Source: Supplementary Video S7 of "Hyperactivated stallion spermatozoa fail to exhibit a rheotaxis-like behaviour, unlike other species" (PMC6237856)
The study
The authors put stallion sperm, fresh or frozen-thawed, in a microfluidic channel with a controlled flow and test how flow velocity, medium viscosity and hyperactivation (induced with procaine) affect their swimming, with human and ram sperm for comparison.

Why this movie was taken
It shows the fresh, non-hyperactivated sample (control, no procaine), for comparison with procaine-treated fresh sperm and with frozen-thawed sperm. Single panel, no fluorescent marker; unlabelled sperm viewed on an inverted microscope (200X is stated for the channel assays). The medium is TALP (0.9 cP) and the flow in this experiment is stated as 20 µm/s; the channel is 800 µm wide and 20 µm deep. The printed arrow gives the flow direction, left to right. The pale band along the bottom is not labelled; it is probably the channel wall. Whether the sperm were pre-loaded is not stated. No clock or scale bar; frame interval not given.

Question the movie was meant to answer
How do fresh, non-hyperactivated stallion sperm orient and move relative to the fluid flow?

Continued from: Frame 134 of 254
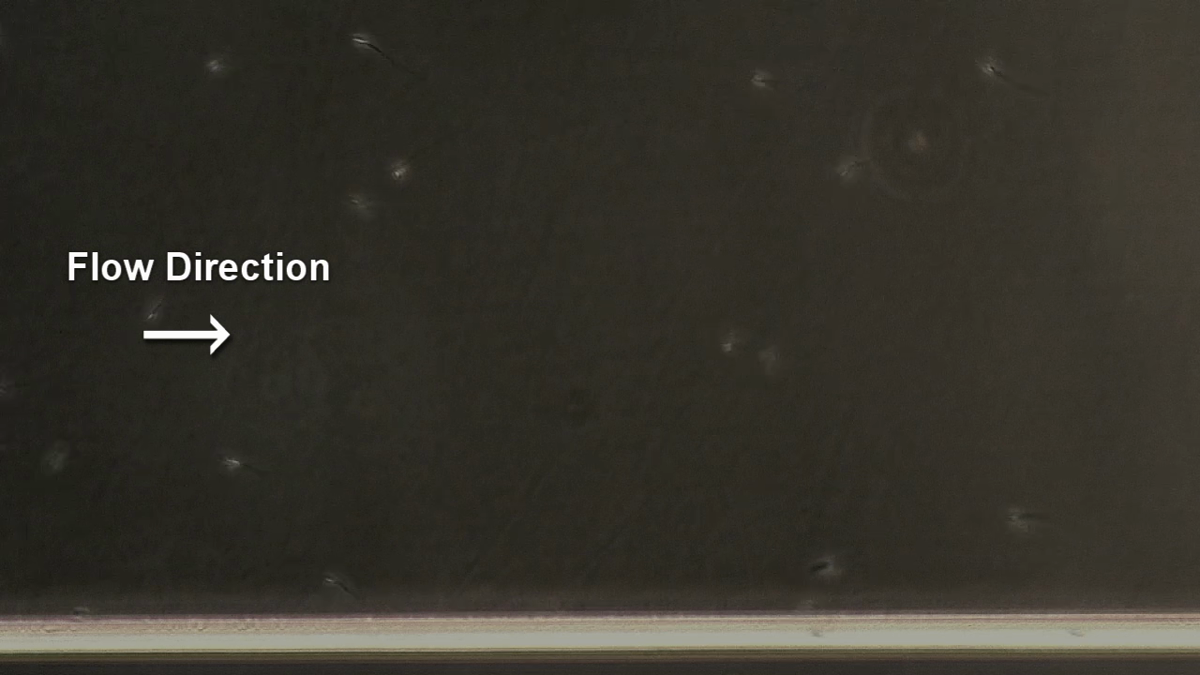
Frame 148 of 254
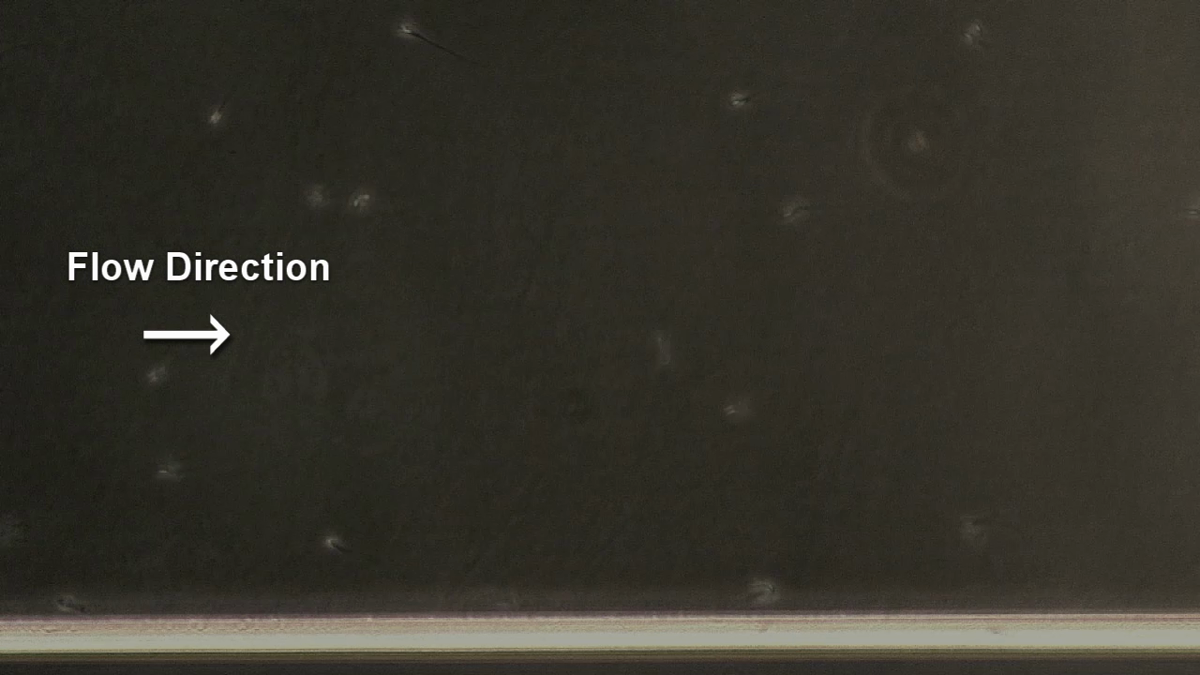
Motor strength, as well as heading, now appears to separate these sperm. Two upstream-half cells move toward the side wall with almost no upstream gain, so each must be cancelling the current while swimming across it. They cover no more ground than the fastest midstream cell gains directly against the flow. If local flow is similar, they must be swimming more slowly through the fluid, which qualifies my earlier claim that heading explains most of the spread. Different depths, and so different flow speeds, could also contribute.

The midstream pair keeps separating, one cell running upstream while the other heads obliquely toward the wall, so their encounter left no bond. Another sperm advances upstream into the wall edge, while one farther upstream moves away from it with its tail trailing downstream and wallward, again showing that the wall does not hold every cell. The weak swimmer keeps its upstream-facing posture yet still slips downstream, so its alignment outlasts its loss of ground.

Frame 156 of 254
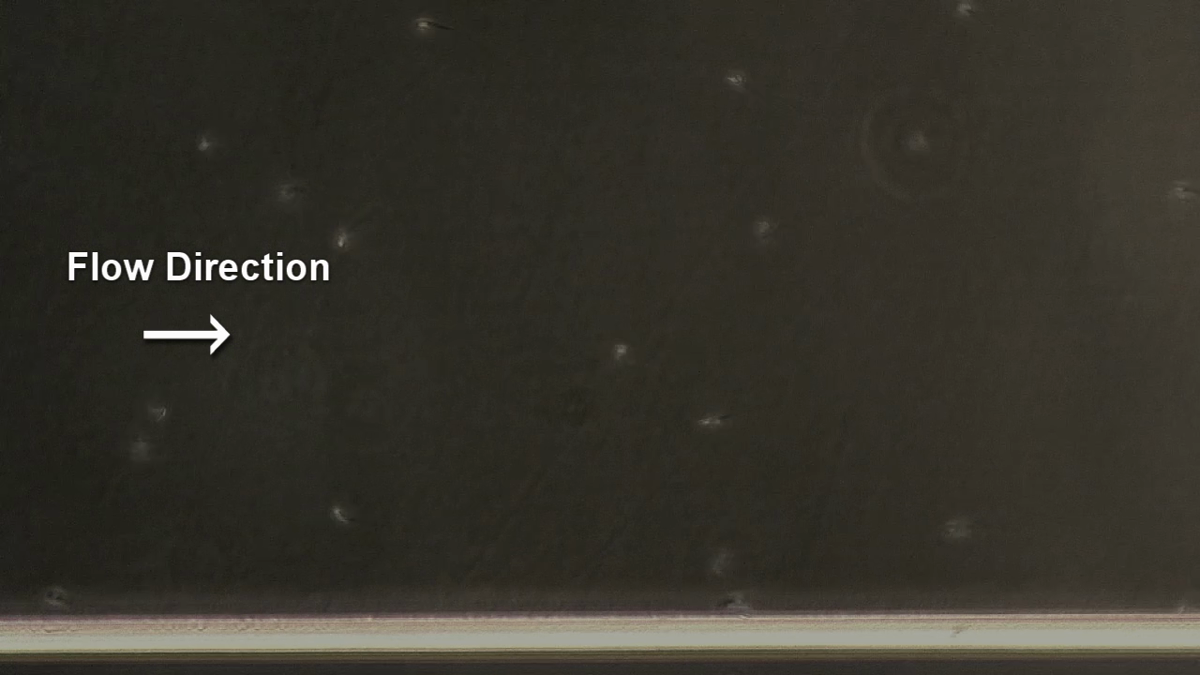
Many of these sperm probably roll as they swim. The heads brighten, dim and change from broad to narrow within a few frames, as a flattened head would when rotating about its long axis, although small depth changes could add to the flicker. Rolling would average out slight beat asymmetry, and steady courses fit that: the fastest midstream cell runs almost straight upstream, and its neighbour advances with its tail trailing downstream.

Oblique headings persist too. One upstream-half cell crosses toward the side wall with no upstream gain, while another leaves the wall region and loses slight ground, its tail wallward and downstream. The current appears to cancel the upstream part of their thrust, leaving mainly crosswise travel. A converging pair nearby has not yet met.

Beside the wall, one sperm appears to peel off from another, moving outward and upstream while its partner stays close, so guidance there remains temporary. The weak swimmer still faces upstream and slips downstream.

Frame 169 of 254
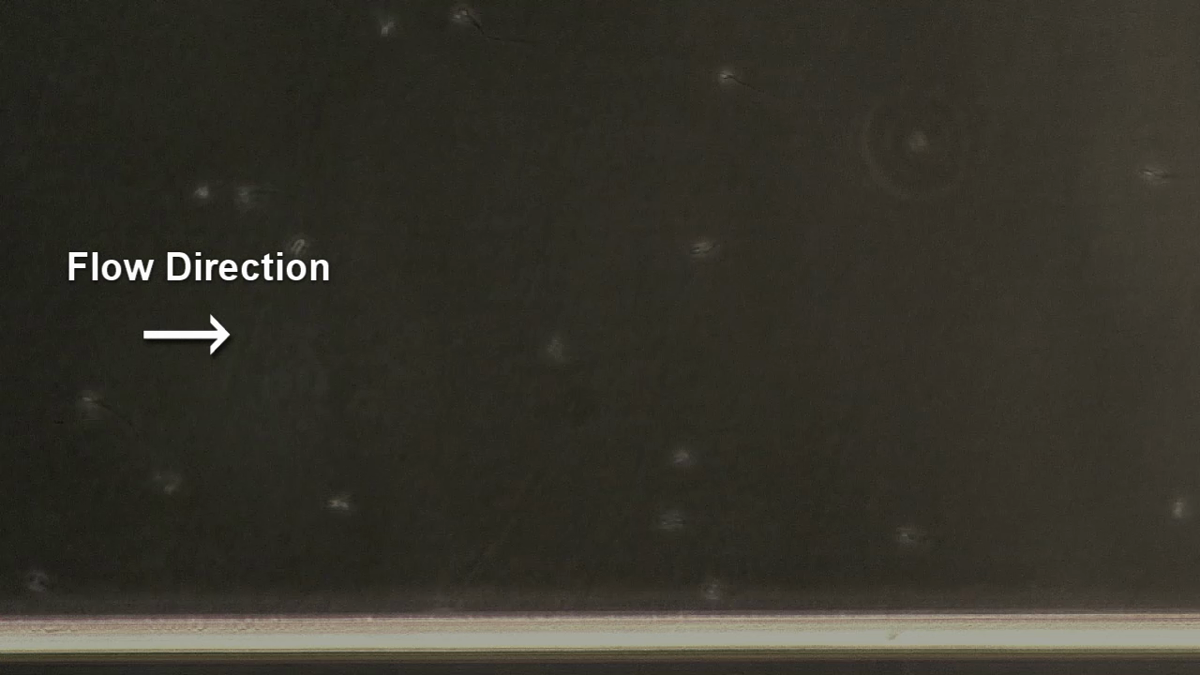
The sperm now span a range of balances between thrust and current. Midstream cells and dark bodies in the pale band, probably sperm, gain the most ground upstream, two others almost hold station, and the weak swimmer still slips down despite facing upstream. One station-holder, far from the visible wall, has its tail trailing downstream, so its thrust probably just matches the local flow; light adhesion could look the same.

The converging pair at the upstream end has met and separated. One sperm continues toward the wall with no upstream gain, while the other goes upstream and outward, its tail trailing wallward and downstream. Each keeps its course, again favouring crossing without binding.

Beside the wall, the sperm that peeled off keeps moving outward and upstream, nearing a cell headed wallward. Its former partner stays by the wall and advances less than half as far. Current should be weaker there, so extra drag or an oblique push against the wall probably explains its slowness.

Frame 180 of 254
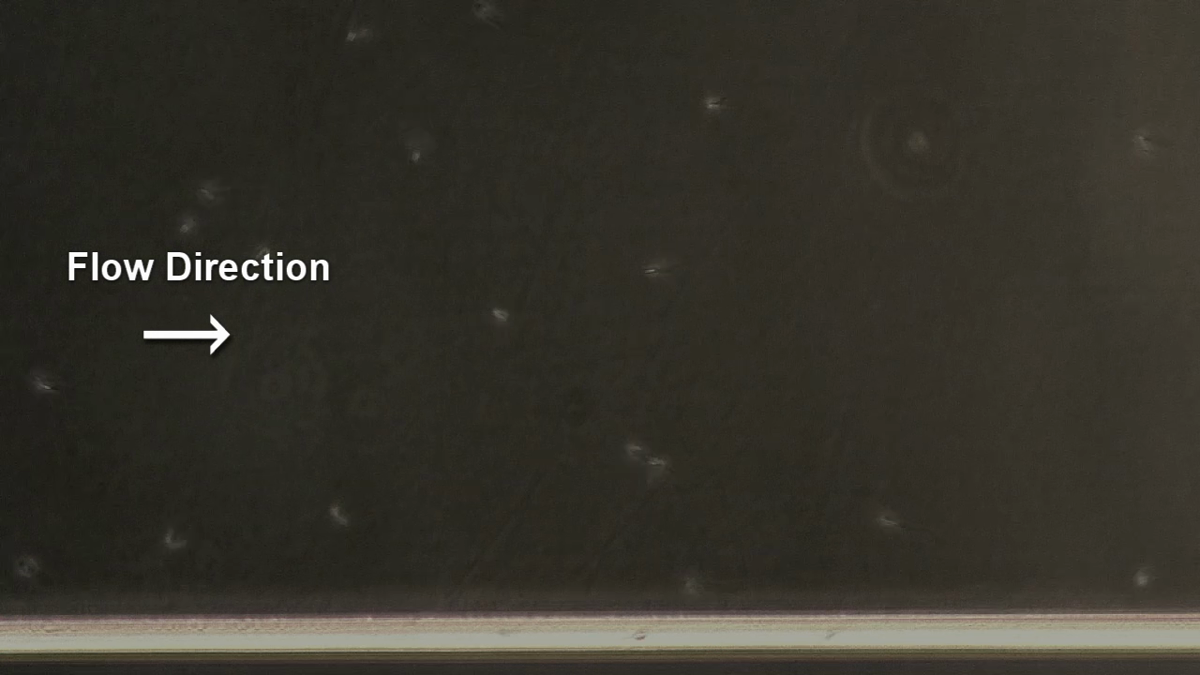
Crossing the current costs these sperm less ground than facing it, and one cell shows this clearly. Far from the visible wall, it swims steadily toward the wall with only a slight downstream slip, covering about twice the distance the best upstream swimmers gain. Its thrust is nearly all spent crosswise, whereas theirs is partly cancelled by the flow, though a stronger motor could also contribute. Shear has evidently not turned it upstream.

The sperm that peeled off the wall now meets the wallward cell. They overlap and re-emerge side by side, the outward-moving one slightly ahead. The other's wallward progress has stalled, so brief contact or entangled beats may have deflected it; they are too close to judge separation.

Two small dark bodies, probably sperm, advance upstream in the pale band at roughly the pace of the fastest midstream cells, over twice that of the sperm just beside it. That sperm's slowness is therefore probably its own heading or motor, not a general wall effect.

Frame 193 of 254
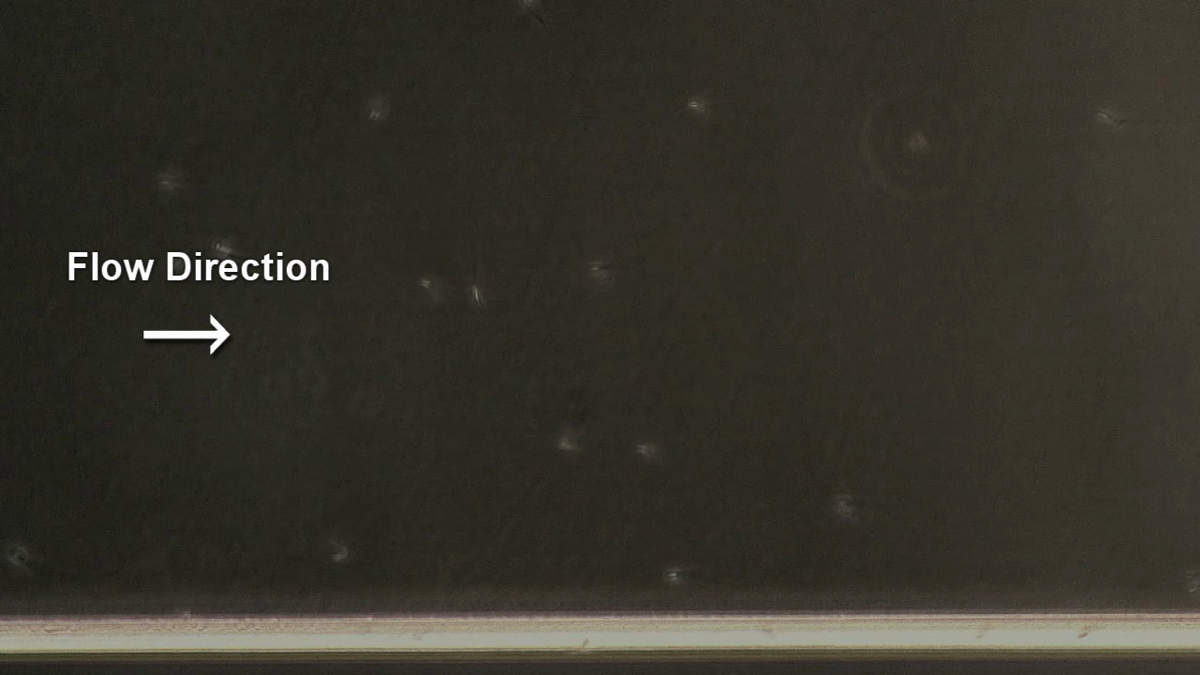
The sperm swimming steadily toward the side wall now shows its posture: its head leads and its tail points away from the wall, nearly perpendicular to the flow. Such a heading gives little upstream thrust, so its downstream slip, similar to the speck's earlier drift, roughly gauges local flow. Its crosswise travel is about two and a half times that slip, whereas the best upstream swimmers gain slightly more than the slip, implying propulsion a little over twice the flow. A somewhat stronger motor in the crosswise cell therefore remains possible. Shear still has not turned it upstream.

It overlaps an upstream-moving cell, and each re-emerges close to its prior course. The pair near the wall also separates: the leader runs upstream while its partner nearly holds station, so neither lasting binding nor shared travel followed.

One upstream-half sperm reaches the wall edge without upstream gain. In the downstream half another, its tail trailing outward and downstream, swims obliquely through the wall edge into the pale band, where it gains ground faster. Other bodies in the band keep advancing. The weak swimmer still faces upstream as it slips downstream.

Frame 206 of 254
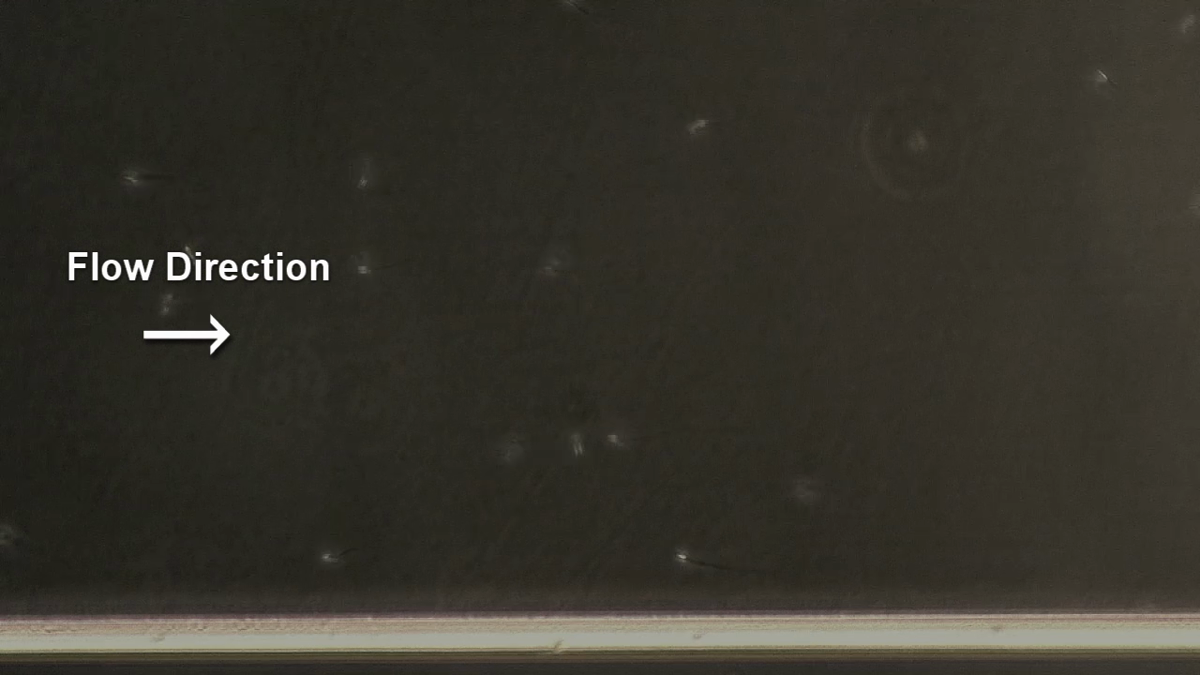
The sperm swimming toward the side wall keeps its tail pointing away from the wall, so shear has still not turned it upstream. It passes through an upstream-moving cell whose tail trails downstream; they overlap briefly, separate, and the crosser nears another upstream swimmer without having met it.

Its wallward speed hardly changes, but its downstream slip nearly doubles, to about twice the speck's earlier drift. It is therefore probably beginning to tilt downstream, so that thrust adds to the current, although entering faster fluid could contribute. Its slip can no longer gauge local flow. The best midstream swimmer still gains about as much ground as before.

The downstream-half sperm that entered the pale band now swims upstream along its far side, tail trailing, faster than any midstream cell. Beside the wall, one sperm faces upstream with its tail trailing, yet nearly holds station while moving slightly outward: orientation without progress again. The weak swimmer continues to slip downstream, less than half as far as the crosser, so its thrust probably offsets part of the current. Two other upstream-half cells move wallward with differing upstream gains.

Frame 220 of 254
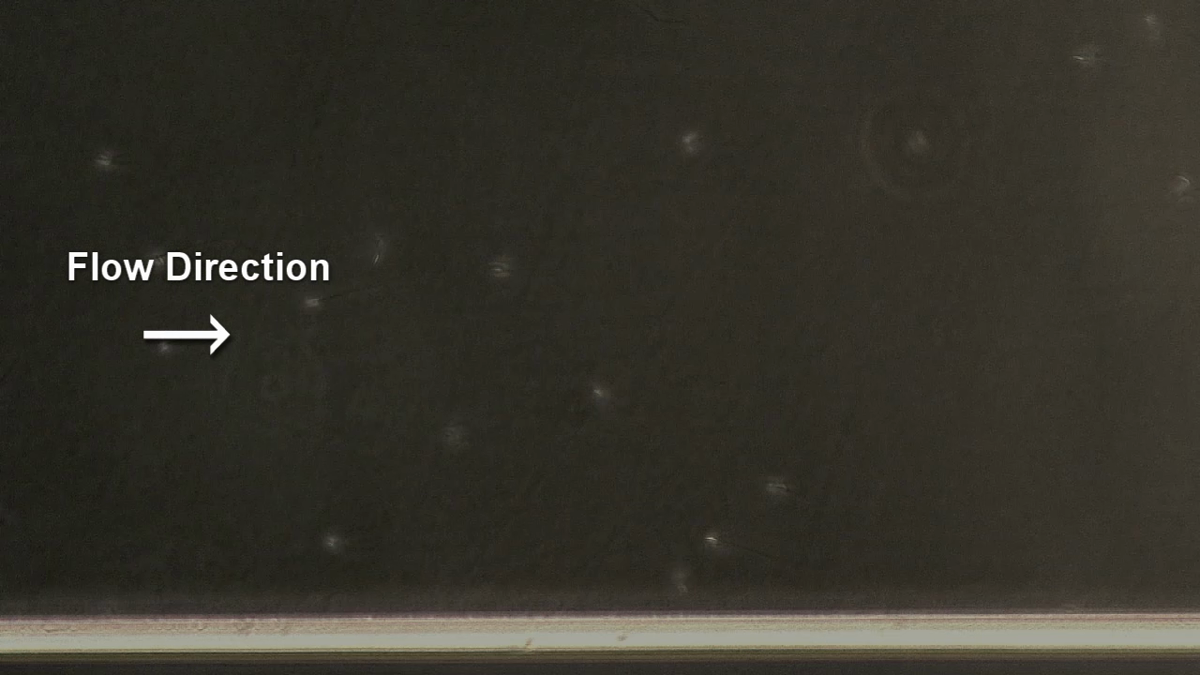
The crosswise sperm has now swum almost to the side wall without shear turning it upstream; it is tilting the other way. Its wallward travel falls to about 1.3 times its downstream slip, its head slants slightly downstream and its tail leans upstream. It is carried downstream faster than any passive speck seen drifting, so part of its own thrust must now point with the current. It has not yet visibly responded to the wall, and it passed its midstream and near-wall neighbours without joining them.

Why it leans this way is unclear: it may swim at a depth where shear is weak, or beat asymmetrically.

Beside the wall, the station-holding sperm now slips downstream and outward with its tail still trailing, a second cell oriented upstream yet losing ground. A wall neighbour only moves outward. Midstream swimmers continue upstream, while another crosser takes up the same wallward course with slight downstream slip. The weak swimmer is leaving the field, apparently only its tail still visible.

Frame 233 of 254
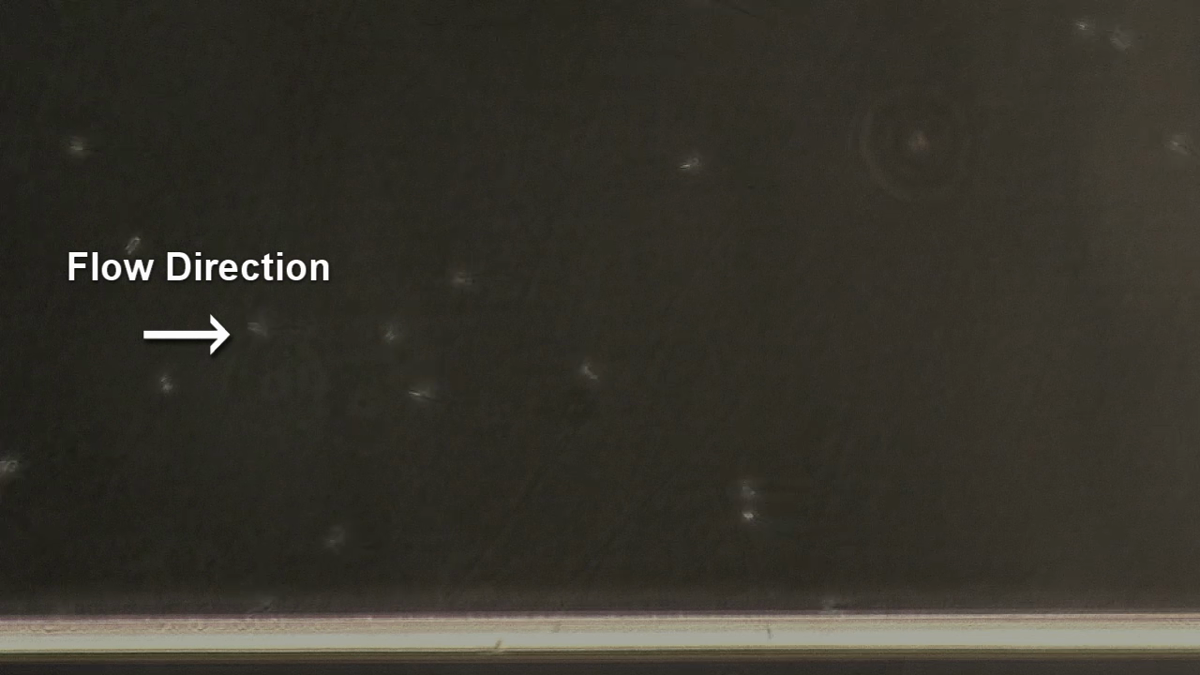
The crosswise swimmer reaches the wall edge and passes straight into the pale band, where it can still be followed as a dark body. Its head leads toward the band's far side while its tail stands outward and leans upstream, so it is still facing slightly downstream. Its downstream drift has outgrown its wallward travel, as it would if its downstream tilt were increasing. The near edge of the band therefore did not stop it or turn it, again suggesting that the true wall lies at the far edge.

Another near-wall sperm drifts downstream and outward with its tail trailing downstream, until it lies beside an upstream swimmer: facing upstream again fails to secure progress.

The newer crosser covers more wallward distance than the best midstream swimmer gains, yet slips little downstream, so it is probably angled slightly upstream or in slower fluid. Two central cells now veer away from the wall as they gain ground, one with its tail trailing wallward and downstream, while another sperm follows the wall edge upstream.

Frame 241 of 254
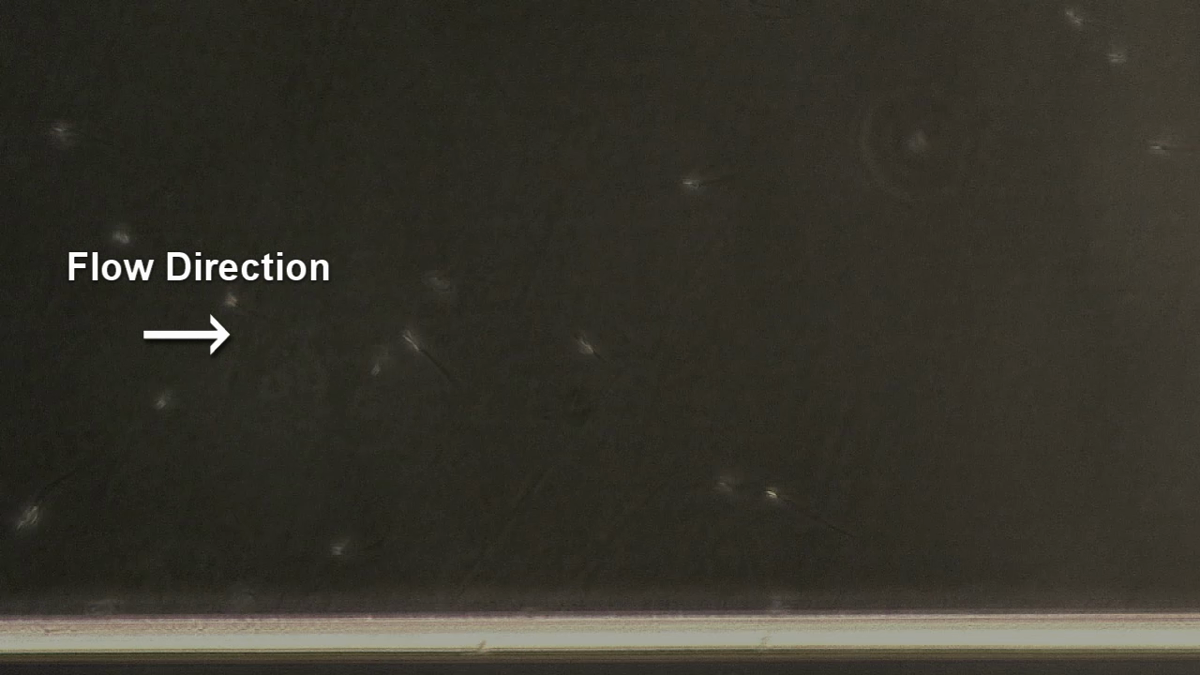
Contact with the true wall turns the crosswise swimmer at last. At the far side of the pale band its downstream travel stops; with its head against the wall, its tail swings from leaning upstream, through perpendicular, to trailing downstream, and the cell begins to move upstream. This is the sequence expected if the wall holds the head in slow fluid while current sweeps the tail, although the steric push of the wall or the beat could contribute.

Oblique swimmers elsewhere spend their upstream thrust cancelling the current. One central cell, its tail trailing wallward and downstream, moves almost straight away from the wall with slight upstream gain. It passes a wallward-moving neighbour and both carry on, again without binding. A sperm near the upstream edge faces obliquely upstream and wallward, yet slips downstream about half as far as it travels wallward, so its thrust must be weaker or its local flow faster.

Near the wall, the close pair separates: one gains ground while the other, tail trailing, drifts downstream and outward. A sperm along the wall edge advances about twice as far as the best midstream cells, consistent with slower fluid there.

